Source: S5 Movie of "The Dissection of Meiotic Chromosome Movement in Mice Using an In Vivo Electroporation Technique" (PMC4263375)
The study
The authors electroporate plasmids into the testes of live mice, then film the isolated spermatocytes to examine telomere, chromosome and nuclear behaviour at different sub-stages of meiotic prophase I.

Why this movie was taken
It is the diplotene example in a set of untreated wild-type cells at different sub-stages. The cell comes from a 21 dpp male, about 24 h after electroporation, and is held on a Cell-Tak-coated dish at 33°C. Green is GFP-TRF1 (telomeres) and GFP-SCP3 (chromosome axes) together, so colour alone cannot separate them. Blue is Hoechst 33342 (DNA); the intensely stained blue regions are pericentromeric heterochromatin. Single panel showing one nucleus. Stacks of 7-12 optical sections, 1 µm apart, were taken every 7 s for about 4 min (35 frames); whether the movie shows a projection is not stated. No clock or scale bar is visible in the supplied frames.

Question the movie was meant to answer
How, if at all, do the telomeres, the heterochromatin and the nucleus as a whole move over a few minutes at this stage?

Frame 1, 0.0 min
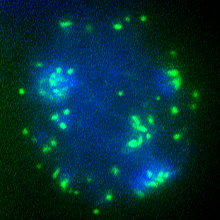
This is a mouse spermatocyte nucleus in diplotene, when the synaptonemal complex is coming apart and homologues remain joined mainly at chiasmata. In earlier prophase, other work shows that telomeres are anchored in the nuclear envelope and coupled through SUN1-KASH5 to cytoplasmic dynein on microtubules, which drags chromosome ends along the envelope and helps homologues pair. The movie asks how much of that movement of telomeres, heterochromatin and whole nucleus persists once pairing is over.

The chromosome ends still appear largely peripheral: many separate GFP foci trace the nuclear outline, as expected for attached telomeres, and those over the interior could lie on the upper or lower envelope if this is a projection. Mouse chromosomes are telocentric, so one end of each sits beside pericentromeric heterochromatin. Accordingly, GFP foci crowd on the intensely Hoechst-stained chromocenters, three of them prominent and near the rim, where centromeric ends of several chromosomes are probably gathered. The isolated foci are probably mostly distal ends.

Long continuous axes are not evident, so TRF1 probably dominates the signal. The bent, elongated GFP structure inside the outline could be clustered telomeres or an SCP3-coated axis segment, perhaps of the sex chromosomes. A single frame says nothing yet about motion.

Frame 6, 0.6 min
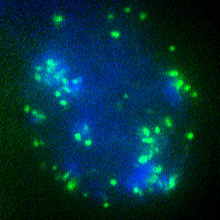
Chromosome ends are still moving in this diplotene cell, and they do not move as one body, so force probably still reaches individual telomeres or small groups. A triplet of GFP foci below the left chromocenter travels inward together by roughly a sixth of the nuclear width in 35 s, in uneven steps with a brief partial reversal. It carries a faint heterochromatin patch, suggesting a cluster of centromeric ends pulled as a unit.

The bent GFP structure drifts up against the lower chromocenter more gradually. It resolves into separate bodies, so it is not one continuous axis, but the largest are short bars about twice as long as wide, whereas isolated telomere foci are nearly round. Touching telomeres and short SCP3-coated axis segments both remain possible.

Heterochromatin deforms too: the left chromocenter stretches into an elongated shape, and the lower one's row of foci separates into clumps, while the right one shifts little. The triplet and bent structure share a heading, so some nuclear rolling may contribute, but rigid rotation would not stretch chromocenters. Dynein pulling through the envelope is a plausible driver, untested here.

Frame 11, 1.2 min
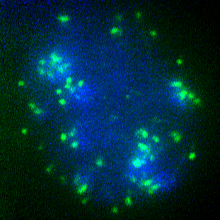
The telomeres are probably moving under two superimposed influences: a partial roll of the nucleus and separate displacements of local groups. Most rim foci on both sides, together with the right chromocenter, shift clockwise along the envelope, a shared sense that strengthens the case for rolling. The cluster at the lower left goes the other way, so a rigid turn cannot explain everything.

The inward triplet lingers, rearranges, then retreats toward the left rim, mostly in the last 7 s, while the left chromocenter shifts the opposite way. Its earlier advance was therefore not sustained; back-and-forth motion would fit intermittent or competing pulls, perhaps still from dynein.

The left chromocenter narrows between its main cluster and a smaller group without separating fully. Near the lower chromocenter, foci regroup between the bent column and the rim. Heterochromatin evidently yields as its attached ends move, though Hoechst-GFP offsets could partly reflect movement between channel exposures.

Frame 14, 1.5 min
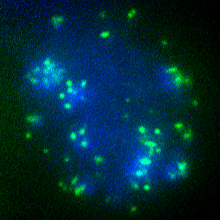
The nucleus now appears to be rolling back the other way, so the turn noted earlier was an oscillation and not steady rotation. Telomere groups at the upper rim, the left chromocenter and the right chromocenter shift counterclockwise, most clearly in the last 7-14 s, while a faint central focus hardly moves, as expected near a pivot. The lower-left cluster does not join in: it holds its place or slips slightly the other way, so the roll is again only partial.

Local displacements persist. The rim group of the lower chromocenter travels about a sixth of the nuclear width, roughly twice the right chromocenter's shift, taking its heterochromatin with it and leaving a gap from the inner mass. The left chromocenter's two parts are also now almost separate, a fifth of the nuclear width apart. Weak cohesion between pericentromeric regions would let unequal pulls divide them, although a tilt could also expose bodies at different depths. The inward triplet re-advances, then partly recoils.

The bent column barely shifts overall, but a thin thread now links its foci, which is what a stretch of SCP3-coated axis would look like.

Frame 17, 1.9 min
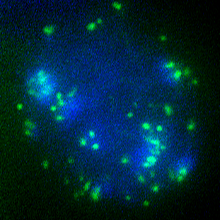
The counterclockwise roll continues after a brief check, and it is now clearer that local groups move at their own pace within it. Upper rim foci shift further along the envelope, the left chromocenter descends, the lower-left cluster moves along the base and right-hand foci climb. Progress is uneven: the left chromocenter first springs back for 7 s, then descends through the next 14 s, whereas the triplet steps inward first, recoils in the middle and advances again at the end. Such stop-and-go motion, out of step between neighbours, suits fluctuating local forces, though the driver remains unidentified.

The lower chromocenter's rim group swings inward against the roll in the first 7 s, nearly closing the gap to the bent column, then returns outward. Its separation was therefore reversible, not progressive.

The left chromocenter's two parts travel together without separating further, and the smaller group and triplet largely keep their internal arrangement, suggesting that local pericentromeric cohesion holds. The bent column also keeps its connected form while its lowest foci converge, which fits tilt or compaction, but cannot distinguish an SCP3 axis from clustered telomeres.

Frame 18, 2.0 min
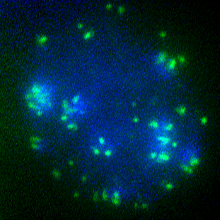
The counterclockwise roll surges: within about 7 s, telomeres and heterochromatin on opposite sides of the nucleus shift together by roughly 10°. Upper rim foci move left, the left chromocenter descends, the base cluster sweeps right and the right chromocenter climbs, while a faint central focus stays almost still. Such shared motion suggests force acting on the nucleus as a whole, perhaps through several envelope attachments, though nothing here identifies the motor.

The heterochromatin mostly rides along intact. The left chromocenter's two bodies stay about a fifth of the nuclear width apart; the main one descends further than the smaller one moves inward, so the pair swivels and the thin zone between them looks clearer without a real gain in distance. The triplet also keeps its spacing, as expected of a cohesive group, whereas the lower chromocenter's rim group spreads into two.

The bent column loses its thread and breaks into discrete bodies, but the middle and lowest ones are still short bars, so an SCP3-coated axis seen at a changed angle remains possible. Several nearby foci also vanish, which supports tilt out of the imaged depth.

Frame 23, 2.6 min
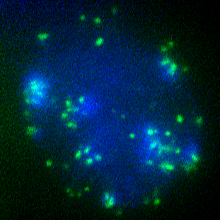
The left chromocenter now comes apart. Its two bodies had stayed about a fifth of the nuclear width apart, but in the last 7 s the main one moves toward the rim as the smaller one moves inward, widening the distance to about 30% and clearing the Hoechst signal between them. In other work, clustered pericentromeric heterochromatin of non-homologous chromosomes dissociates from late pachytene through diplotene (PMC8448346), so this may be that process caught in action; opposed pulls on attached ends could drive it.

The roll proves another half-swing. Over the first 14-20 s the nucleus turns back, with the left chromocenter rising, the right one dropping and the base cluster shifting left. A weaker counterclockwise rebound then loses coherence: in the last 7 s foci at the upper rim slide left while a brighter one just beneath goes right.

A single GFP focus also appears to move between clusters. It leaves the edge of the lower chromocenter, crosses about a quarter to a third of the nuclear width in under 30 s, and reaches the triplet, which is moving toward the left rim before partly recoiling. A similar focus had hovered between these groups since about 1.1 min, so this may be a return. Such a run suits directed pulling at the envelope, though a recoiling chromosome is possible.

The bent column spreads, but short bars persist in it, leaving its nature open.

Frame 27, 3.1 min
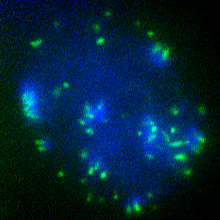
The division of the left chromocenter is completed: its two bodies move on from about 30% to more than a third of the nuclear width apart, mostly in one step near 2.8 min, with no Hoechst bridge left between them. The outer body flattens and elongates along the rim as its attached ends spread, and the inner one becomes a separate central chromocenter.

Meanwhile the nucleus makes another counterclockwise swing. The outer left body descends, the base cluster sweeps right and the upper-right chromocenter climbs, each turning roughly 10-15° around a nearly still central focus. The base and right side move mostly in the first 7 s, then slow, fitting intermittent force on the whole nucleus.

Individual telomeres still defy the roll. Apparently the focus that recently joined the triplet detaches within 7 s, pauses, then crosses back to the group's other side while its neighbours drift the opposite way; that association was transient. Another focus probably leaves the small lower-left cluster and climbs against the roll, covering about a seventh of the nuclear width in the last 7 s.

Between the inner and rim halves of the former lower chromocenter, where the bent column lay, a thin GFP rod about three times longer than wide persists while isolated foci stay round. A segment of SCP3-coated axis now seems likely. Tagged SCP3 is brightest on XY axes from late pachytene (PMC6096571), so sex chromosomes are a candidate.

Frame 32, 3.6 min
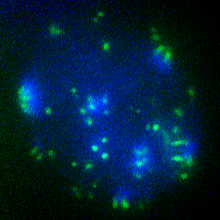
Pericentromeric heterochromatin is sliding away from chromosome ends that hold their place, so these chromosome regions are only loosely coupled. The chromocenter inward of the thin rod travels about 15% of the nuclear width toward the base, mostly in two steps within 20 s, carrying several foci. The bright focus at its inner edge hardly moves, perhaps because it is tethered at the envelope. Momentary Hoechst-GFP offsets probably reflect movement between exposures.

Other associations loosen only briefly. The small lower-left cluster opens toward a neighbouring focus, closes up again within 7 s and then reopens, so its ends part and regroup without a lasting split. Two loose foci near the outer left chromocenter part, one heading rimward and the other inward. By contrast, the two bodies of the divided left chromocenter keep their distance.

The roll loses coherence: the base cluster swings back clockwise over about 14 s while upper-right rim foci still drift counterclockwise; these later reverse, as a right-rim focus climbs. Separate local forces fit better than one turning force.

The rod persists, and a faint bent arm runs from it toward the stationary focus, strengthening the SCP3-axis reading.

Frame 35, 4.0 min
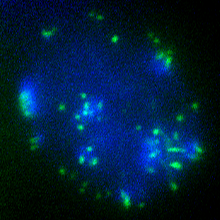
Clusters of chromosome ends are still parting and rejoining as the recording ends, so motion has not stopped in this diplotene nucleus, although it is gentler over this last minute than around mid-recording. The chromocenter inward of the rod moves back toward it by about 7% of the nuclear width and closes on the focus that held its place, so their separation was reversible slippage. Meanwhile the triplet, nearer the lower-left rim, moves the opposite way, mostly in the first 7 s, keeping its spacing and a faint heterochromatin patch, then partly recoils.

Two loose foci flanking the central chromocenter swing inward, rimward and inward again together, while that chromocenter drifts steadily rimward. They probably share an envelope patch that the heterochromatin does not follow.

Right-side telomeres and the upper-right chromocenter shift clockwise over the last 14 s as the base cluster recoils the same way, but upper foci diverge, so any roll is partial. Intermittent envelope pulling fits, though the motor remains untested.

The rod descends but stays straight as rim foci climb past its outer end, still favouring a stiff SCP3 axis.

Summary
In a diplotene spermatocyte, telomeres are expected to be attached to the nuclear envelope, with centromeric ends gathered in chromocenters. In other work, KASH5 links such ends to dynein (PMC9242646); this movie does not test the driver. At 0.0 min, GFP foci trace the rim and crowd the chromocenters. Local groups move by 0.6 min, and most rim foci turn clockwise by 1.2 min. The turn reverses from 1.5 min, surging by about 10° at 2.0 min. After a clockwise half-swing by 2.6 min, it resumes by 3.1 min and loses coherence by 3.6-4.0 min. The net turn is counterclockwise, roughly 15-20° for upper and right rim groups and about 30° for the base cluster (about 40° at 3.1 min), if it was followed correctly. Meanwhile the left chromocenter stretches (0.6 min), becomes two adjoining bodies (1.2 min) and separates fully between 2.5 and 2.8 min; the lower one also parts into inner and rim halves. Heterochromatin slips past a stationary focus and partly returns (3.6-4.0 min). Motion continues to the end, but more gently in the last minute.

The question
The movie answers this partly. Telomeres clearly move, individually and in groups, in stop-and-go steps with frequent reversals. Heterochromatin moves with its attached ends, but also stretches, divides and slips (1.2, 2.6 and 3.6 min). Most of the nuclear contents turn back and forth with little net shift of the nucleus (1.2, 2.0 and 3.1 min). Whether the nucleus itself rotates is less certain: the envelope and cytoplasm are unlabelled, so chromosomes sliding along the envelope, or the whole cell turning, could look similar. Unequal turning and tracks that pass each other exclude purely rigid rotation. In the companion pachytene movie the GFP pattern changes faster over the same 7 s, so this diplotene cell looks less mobile, though that is one cell each. In a separate companion pair at 20 dpp, the nocodazole-treated cell keeps its pattern far better over 30 s than the untreated one. That suggests microtubules contribute to such movement in those cells; it was not tested at this stage. Speeds and depth need a scale, three-dimensional data and more cells.

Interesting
1. The left chromocenter divides lastingly: one body at 0.0 min, two about a fifth of a nuclear width apart from 1.2 to 2.5 min, then more than a third apart from 2.8 min to the end. Non-homologous pericentromeric clusters are known to dissociate from late pachytene on (PMC8448346), and this may show one doing so in seconds-long steps. Confidence is fairly high for the separation and low for the cause. Test: 3D tracking with dynein or microtubule inhibition.

2. One focus apparently crosses from the lower chromocenter to the triplet (2.6 min), then leaves (3.1 min). A similar focus hovered between the two groups from 1.1 to 1.9 min, so it may shuttle. Chromosome-end associations may be transient, even after pairing. Confidence is moderate, since 7 s sampling could swap identities. Test: faster volumes with one telomere labelled separately, and SUN1- or KASH5-deficient cells.

3. A straight GFP rod lies between the two halves of the former lower chromocenter at 2.8-4.0 min, while isolated foci stay round. It appears where the bent column lay, whose bodies were short bars from the start. It could be a stiff SCP3 axis, perhaps of the sex chromosomes. Confidence is moderate for an axis and low for sex-chromosome identity. Test: TRF1 and SCP3 in different colours, then γH2AX staining of the same cell.

